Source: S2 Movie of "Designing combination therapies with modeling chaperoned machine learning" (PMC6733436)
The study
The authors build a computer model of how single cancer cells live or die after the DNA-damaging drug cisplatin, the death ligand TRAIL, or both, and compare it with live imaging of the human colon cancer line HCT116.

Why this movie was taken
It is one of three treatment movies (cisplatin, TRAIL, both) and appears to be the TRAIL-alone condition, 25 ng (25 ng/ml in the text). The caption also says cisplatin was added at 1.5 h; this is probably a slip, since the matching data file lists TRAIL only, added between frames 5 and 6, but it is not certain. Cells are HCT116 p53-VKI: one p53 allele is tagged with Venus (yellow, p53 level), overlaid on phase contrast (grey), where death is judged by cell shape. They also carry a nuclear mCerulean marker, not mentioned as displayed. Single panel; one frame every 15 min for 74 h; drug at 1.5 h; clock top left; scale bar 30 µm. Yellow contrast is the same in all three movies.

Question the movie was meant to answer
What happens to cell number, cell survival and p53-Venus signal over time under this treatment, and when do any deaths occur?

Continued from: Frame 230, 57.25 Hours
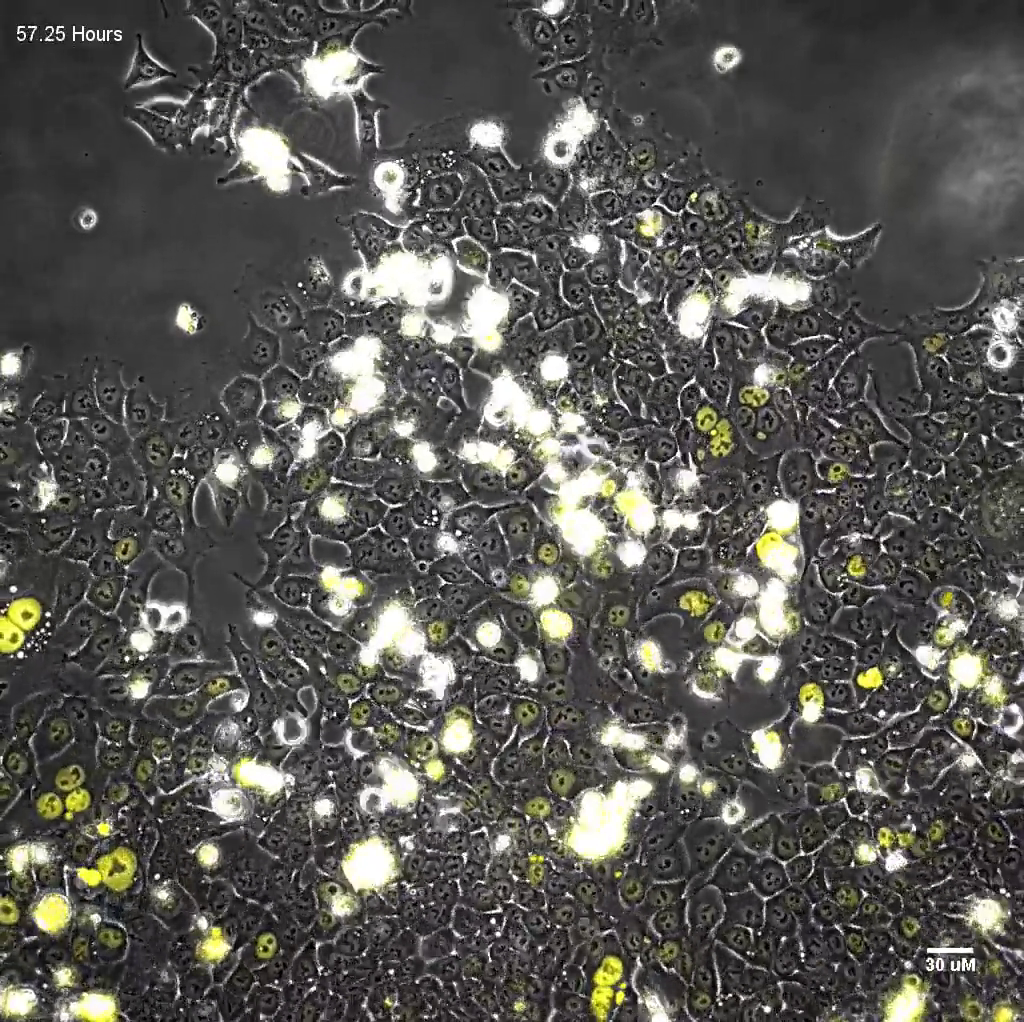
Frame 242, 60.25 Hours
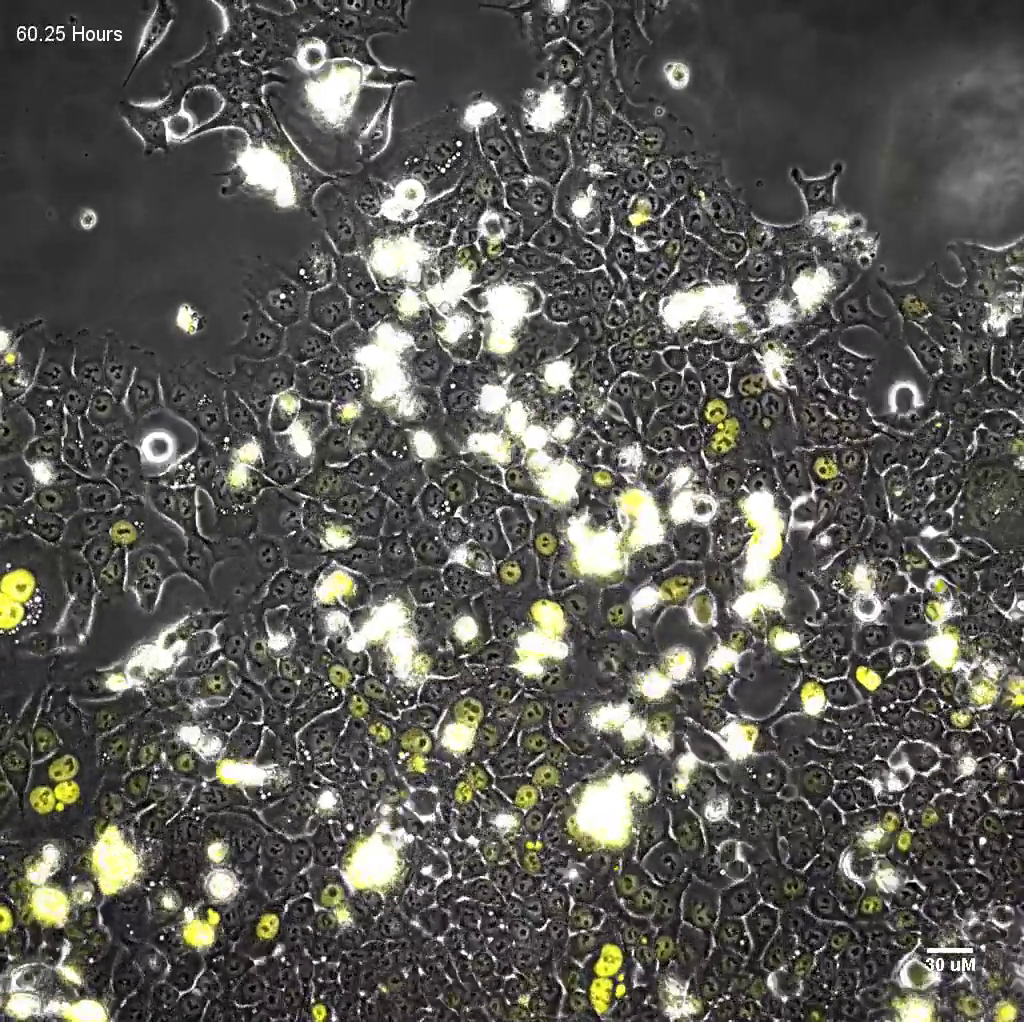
Survivors are still dividing briskly, including one with raised p53. In the upper island's interior, two neighbouring cells are round or paired around 57.75–58.25 h and flat by 58.75 h; a cell higher up follows the same course. Beside the lower central gap, a p53-positive cell balls up by 58.25 h and is a doublet at 58.75 h with p53-Venus in both halves. It probably completes division, but one likely daughter is still contracted at 60.25 h, perhaps because it has few neighbours to pull against. The upper left-hand gap fills.

Death has probably not stopped. At lower left, the cell with a very large p53-bright nucleus contracts from about 58.25 h into a ragged body, so apoptosis or a failed mitosis is likely. At the upper island's right edge, one spreading cell becomes a granular clump, possibly a fresh death. A cell near the central dead mass stays round for over two hours; its fate is open, as is that of newly rounded cells in the top island. The multinucleate pair stays flat, and most nuclei remain p53-dim.

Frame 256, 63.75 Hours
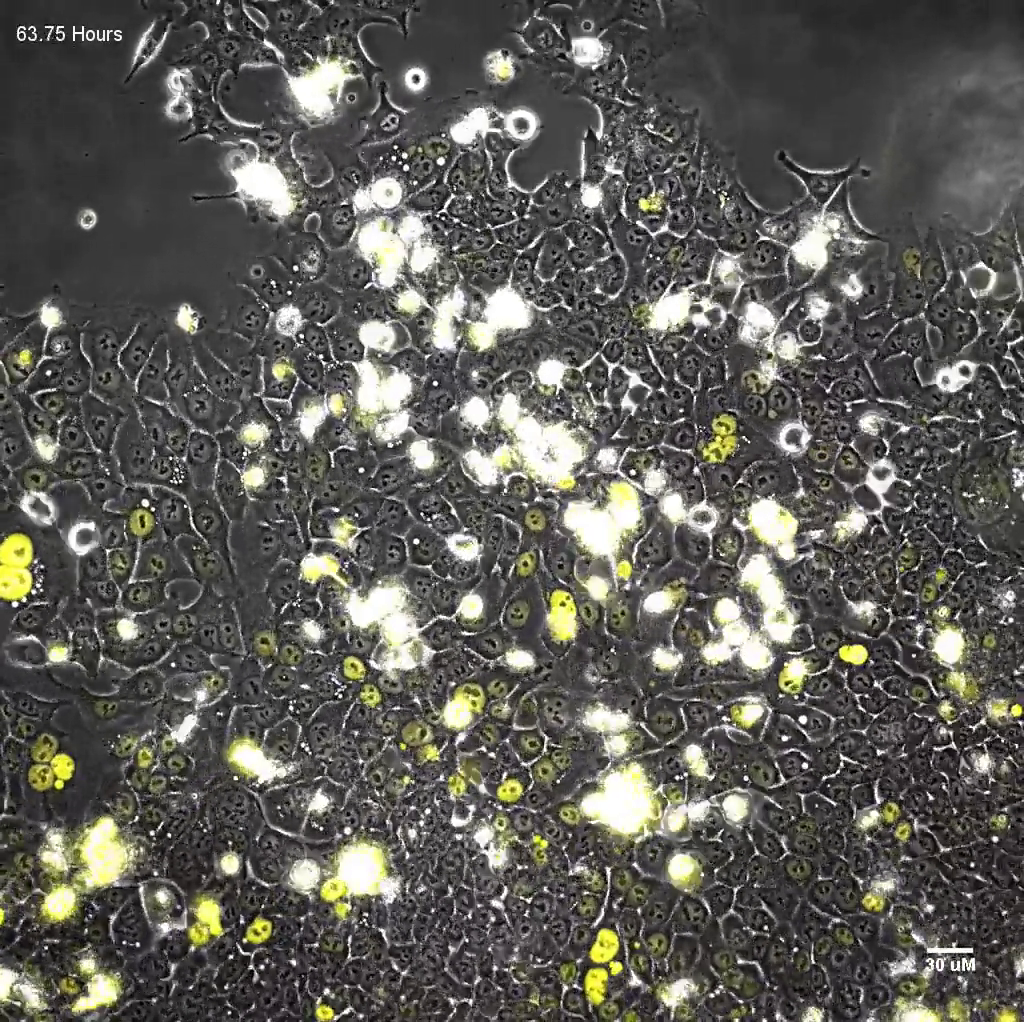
Growth now carries most of the survivors into a nearly closed sheet. At left, an isolated ball is a doublet by 60.75 h and flat by 61.5 h; soon after, spreading neighbours close the last large gap there. Several cells below the lower central gap are round or paired at 60.75 h and mostly flat by 62.5 h, as the gap seals. Another burst in the upper island rounds around 61.5–62.0 h and largely flattens by 62.5 h. The still-contracted likely daughter of the p53-positive division loses its compact outline by about 63.25 h, probably by respreading.

Adhesion fails more at the edges: near the island's top, cells round and pull apart after 62.5 h, leaving a bay with taut, concave margins, more like retraction than mass death.

The round cell by the central dead mass never flattens, now at least five hours, so mitotic arrest or death is likelier than normal division. No other clear apoptosis can be followed among the shifting dead bodies. The multinucleate pair stays flat, and most nuclei remain p53-dim.

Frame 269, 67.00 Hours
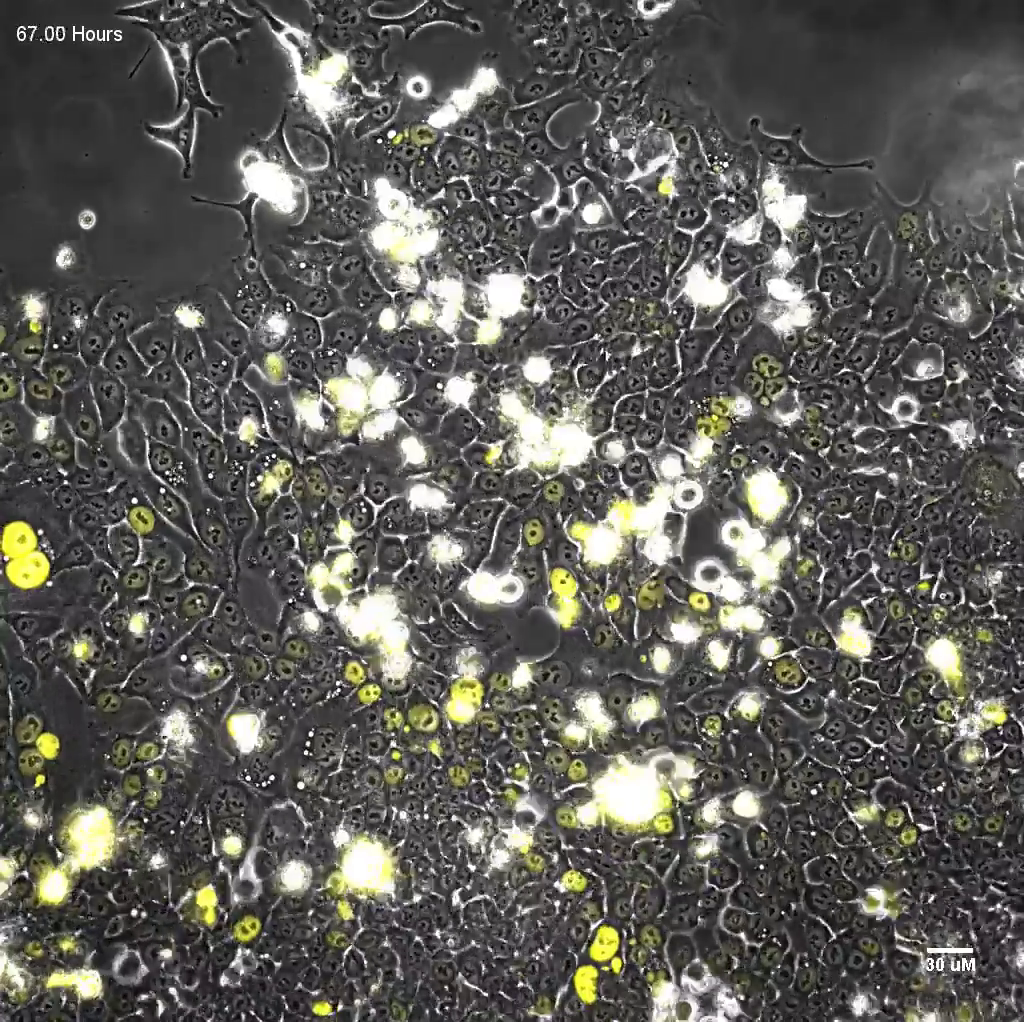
Survivors remain in rapid turnover nearly three days after treatment, rounding in local clusters and mostly respreading within about an hour. Rounded cells at lower left flatten by about 65 h; a group in the crowded lower sheet is round at 65.5 h and largely flat by 66.5 h, and cells at the upper island's right edge round around 66.5 h and partly respread by 67.0 h. The bay near the top shrinks to a small hole as cells spread back, supporting retraction rather than death. Newly rounded cells open another gap beside the central dead masses.

What appears to be the long-rounded cell there still has not flattened, so arrest or slow death remains likelier than normal division. To the right, a compact p53-bright cell gives way to a ragged body, a probable death, though moving debris makes this uncertain. The multinucleate pair stays flat, the lower cell's p53-Venus perhaps weakening. Other very large p53-bright nuclei also persist in attached cells, while most nuclei remain p53-dim.

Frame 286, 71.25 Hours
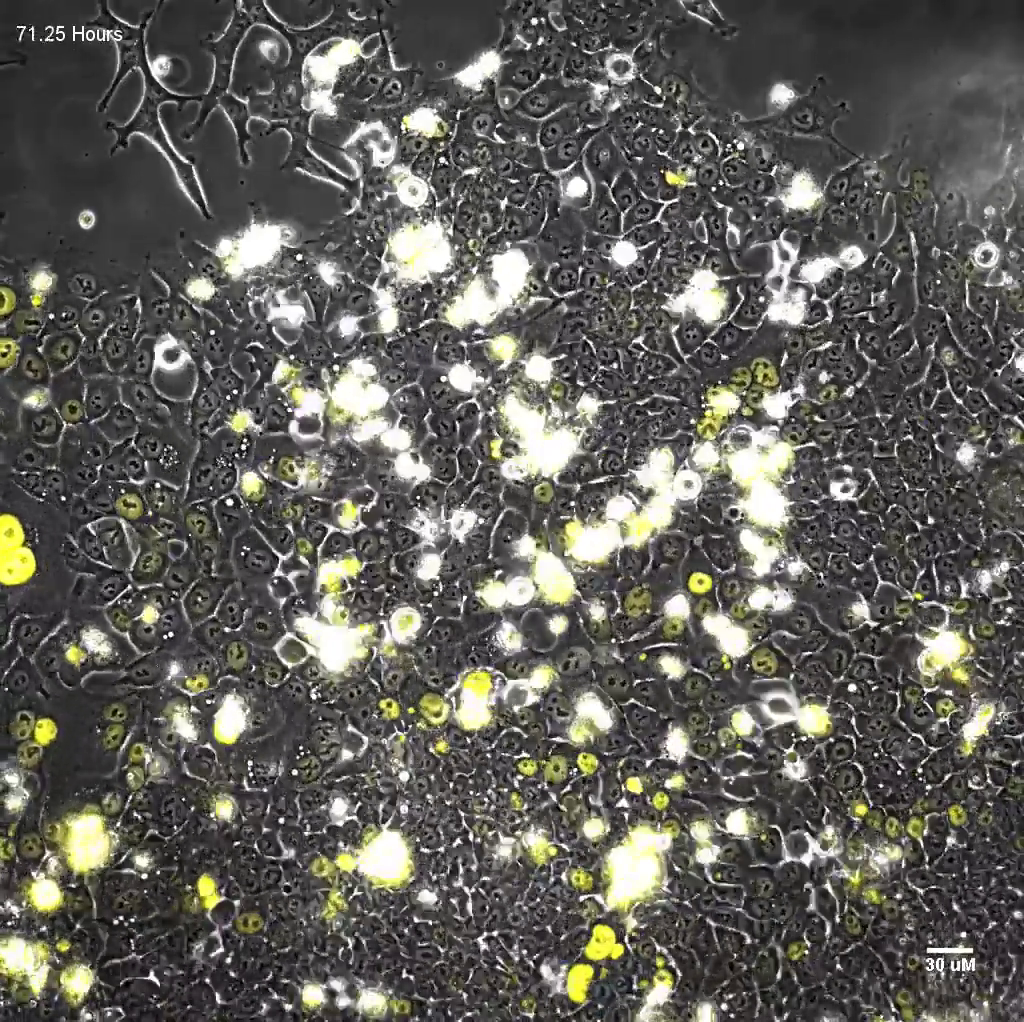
The survivors are still cycling nearly three days after TRAIL, and their divisions both open and refill gaps. A cluster above the central gap is round by about 69.0 h, still refractile at 69.75 h and mostly flat by about 70.5 h, while cells in the upper-left sheet that round around 69.0 h are largely flat by 69.75 h. A group in the dense lower sheet follows the same course. The gap itself is widest around 68.0–68.25 h and largely filled by 69.5 h by neighbours and dead bodies, consistent with mitotic retraction. At top left, spindly cells extend branching processes onto open substrate without collapsing.

Not every rounded cell recovers: the long-rounded one by the dead masses is still a ball more than thirteen hours after it rounded, now favouring death over slow mitosis. To its lower left, a refractile doublet also fails to spread for more than four hours, so it is probably dead or dying. The nearby p53-bright pair disappears beneath a bright mass, leaving its fate hidden. The upper multinucleate cell stays flat, but debris partly hides its partner. Most nuclei remain p53-dim, so neither division nor death brings a general p53 rise.

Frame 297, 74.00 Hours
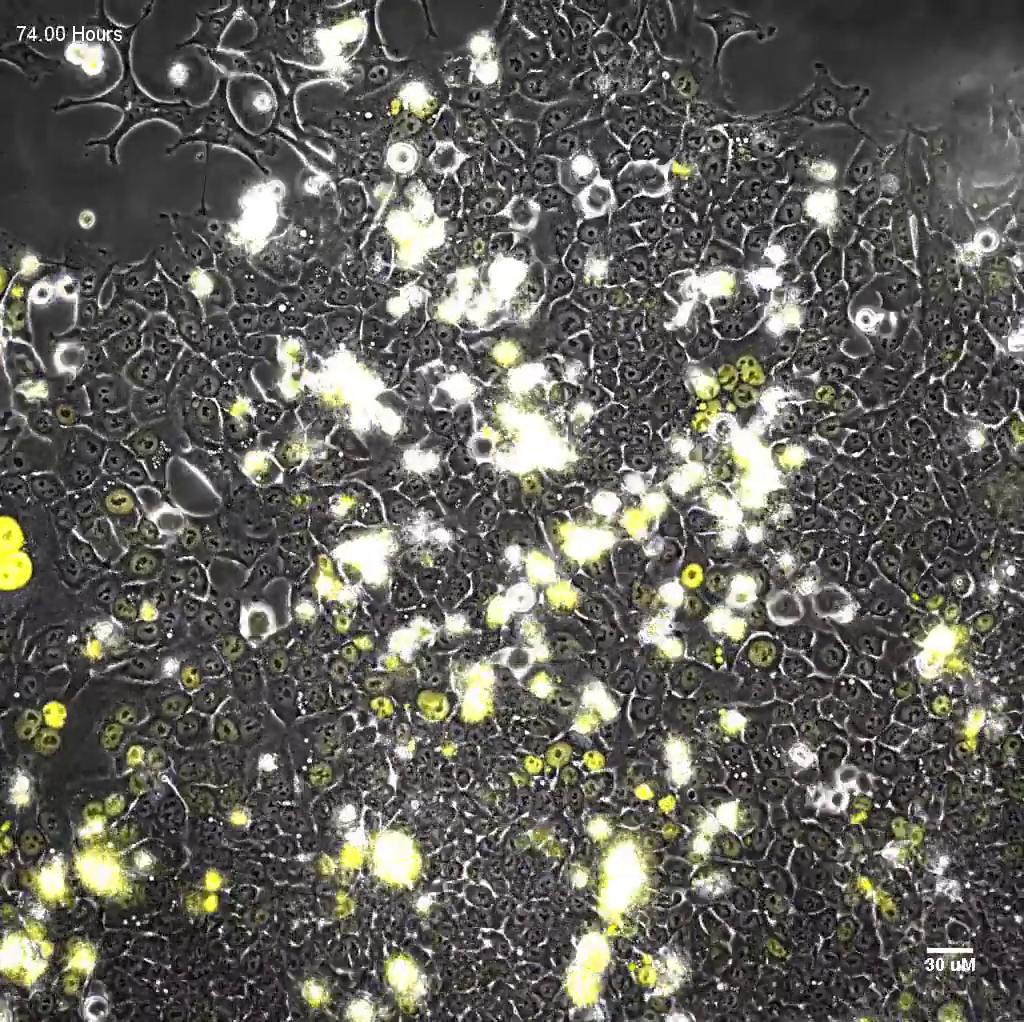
The survivors end the movie still dividing. Near the central dead masses, a cell rounded by 72.25 h is followed by paired, then flat, cells within about an hour, and a neighbour follows the same course slightly later. The gap right of the lower center, widest near 71.75 h, closes again as cells respread. New groups have rounded by 74.0 h at the left edge, lower right and near the top, so their fates are unknown.

The long-rounded ball beside the dead masses loses its hollow, smooth outline after about 71.25 h and is hidden among solid bright bodies without visibly respreading, which supports death. The smooth p53-bright nuclei at the bottom give way to a refractile mass, through death or overlying debris. The upper multinucleate cell remains attached, and most nuclei stay p53-dim.

Overall, deaths became apparent from about 4–6 h and thinned later, without a general p53 rise, while survivors rebuilt a dense sheet. This fits fractional killing by TRAIL, with survivors probably below the caspase threshold. Without an untreated control, late deaths cannot be assigned to TRAIL.

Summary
HCT116 cells form adherent epithelial islands in which TRAIL can trigger caspase-8 and, usually through mitochondrial opening, apoptosis. p53 forms a separate damage-response arm, reported by nuclear Venus. Before treatment, most cells were spread and p53-dim, some were dividing, and a few were already bright or dying. From about 4–6 h, more attached cells rounded and collapsed into ragged bodies without respreading. Killing was clearest from about 5 to 20 h and continued, less densely, beyond a day. Survivors closed gaps from about 15 h, and growth clearly led after about 40 h. Dividing cells rounded, paired and usually flattened within an hour; their neighbours' retraction opened temporary gaps. By 74 h the islands had merged into a dense sheet carrying dead bodies. Most nuclei stayed p53-dim, although p53-bright cells, often with large or multiple nuclei, persisted and sometimes divided. This fits fractional killing: in single-cell caspase-8 imaging of other cells at 25 ng/ml TRAIL, survivors' caspase-8 activity rose slowly, stayed below the death threshold and fell back within about half a day (PMC4461398). Caspase activity was not imaged here.

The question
The movie answers this partly. Cell-covered area rises about threefold, from 32% of the field at 0 h to 70% at 48 h and over 90% at 74 h, and many divisions complete, so cell number clearly rises; without lineage counts I cannot give a survival fraction. Attached bright bodies number about 12 at 0 h, 20 at 10 h, 41 at 20 h and 54 at 40 h, then level off near 60–75; floating debris blurs these counts. In the cisplatin movie the same count stays at 14–19 through 25 h and climbs only later, whereas cisplatin plus TRAIL follows this movie's early rise, so the early deaths are probably TRAIL's. p53-Venus shows no general rise: nuclei above a fixed brightness cover 3–6% of the flat cell area throughout, whereas at the same contrast they rise from 1% to about 12–14% with cisplatin and, later, with both drugs. That strongly supports TRAIL alone and a slip in the caption. These are single fields with no untreated control, so excess death cannot be measured exactly.

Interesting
1. p53-bright cells with abnormal nuclei kept cycling. A giant one divided at 4.75 h into two similar daughters; another at lower left divided at 26.75 h and lost one daughter four hours later; a multinucleate cell entered mitosis around 34 h and respread as two multinucleate masses, of which at least the upper persisted to 74 h. Polyploid cells may tolerate raised p53. I am confident of mitotic entry, less so of clean division in the last case. Chromatin and membrane markers, with p21 staining, would test this.

2. Cells tended to round together with neighbours. Brief roundings 25–50 µm apart and within 45 min occurred about twice as often as when their times were shuffled by 1.5–5 h, in every part of the movie including the first 20 h. Shared lineage or local mechanics therefore seems likelier than recovery from TRAIL alone. Confidence is moderate, because a rounding cell may simply pull its neighbours round. Lineage tracking with a cell-cycle reporter in untreated islands would separate these.

3. Some cells stayed round for four and a half to more than five hours (for example 12.5–18, 34–38.5 and 37.75–43 h) and then became ragged. They may have died during stalled mitosis, or TRAIL may have killed them slowly. A chromatin marker with a caspase reporter would tell.

4. Dead bodies stayed on a growing sheet rather than disappearing. Neighbours may extrude dying cells and close beneath them while clearing little debris. Retention is clear; extrusion is a guess, since debris also drifts in. Three-dimensional imaging with membrane, actin and caspase reporters, followed by gentle washing, would test it.

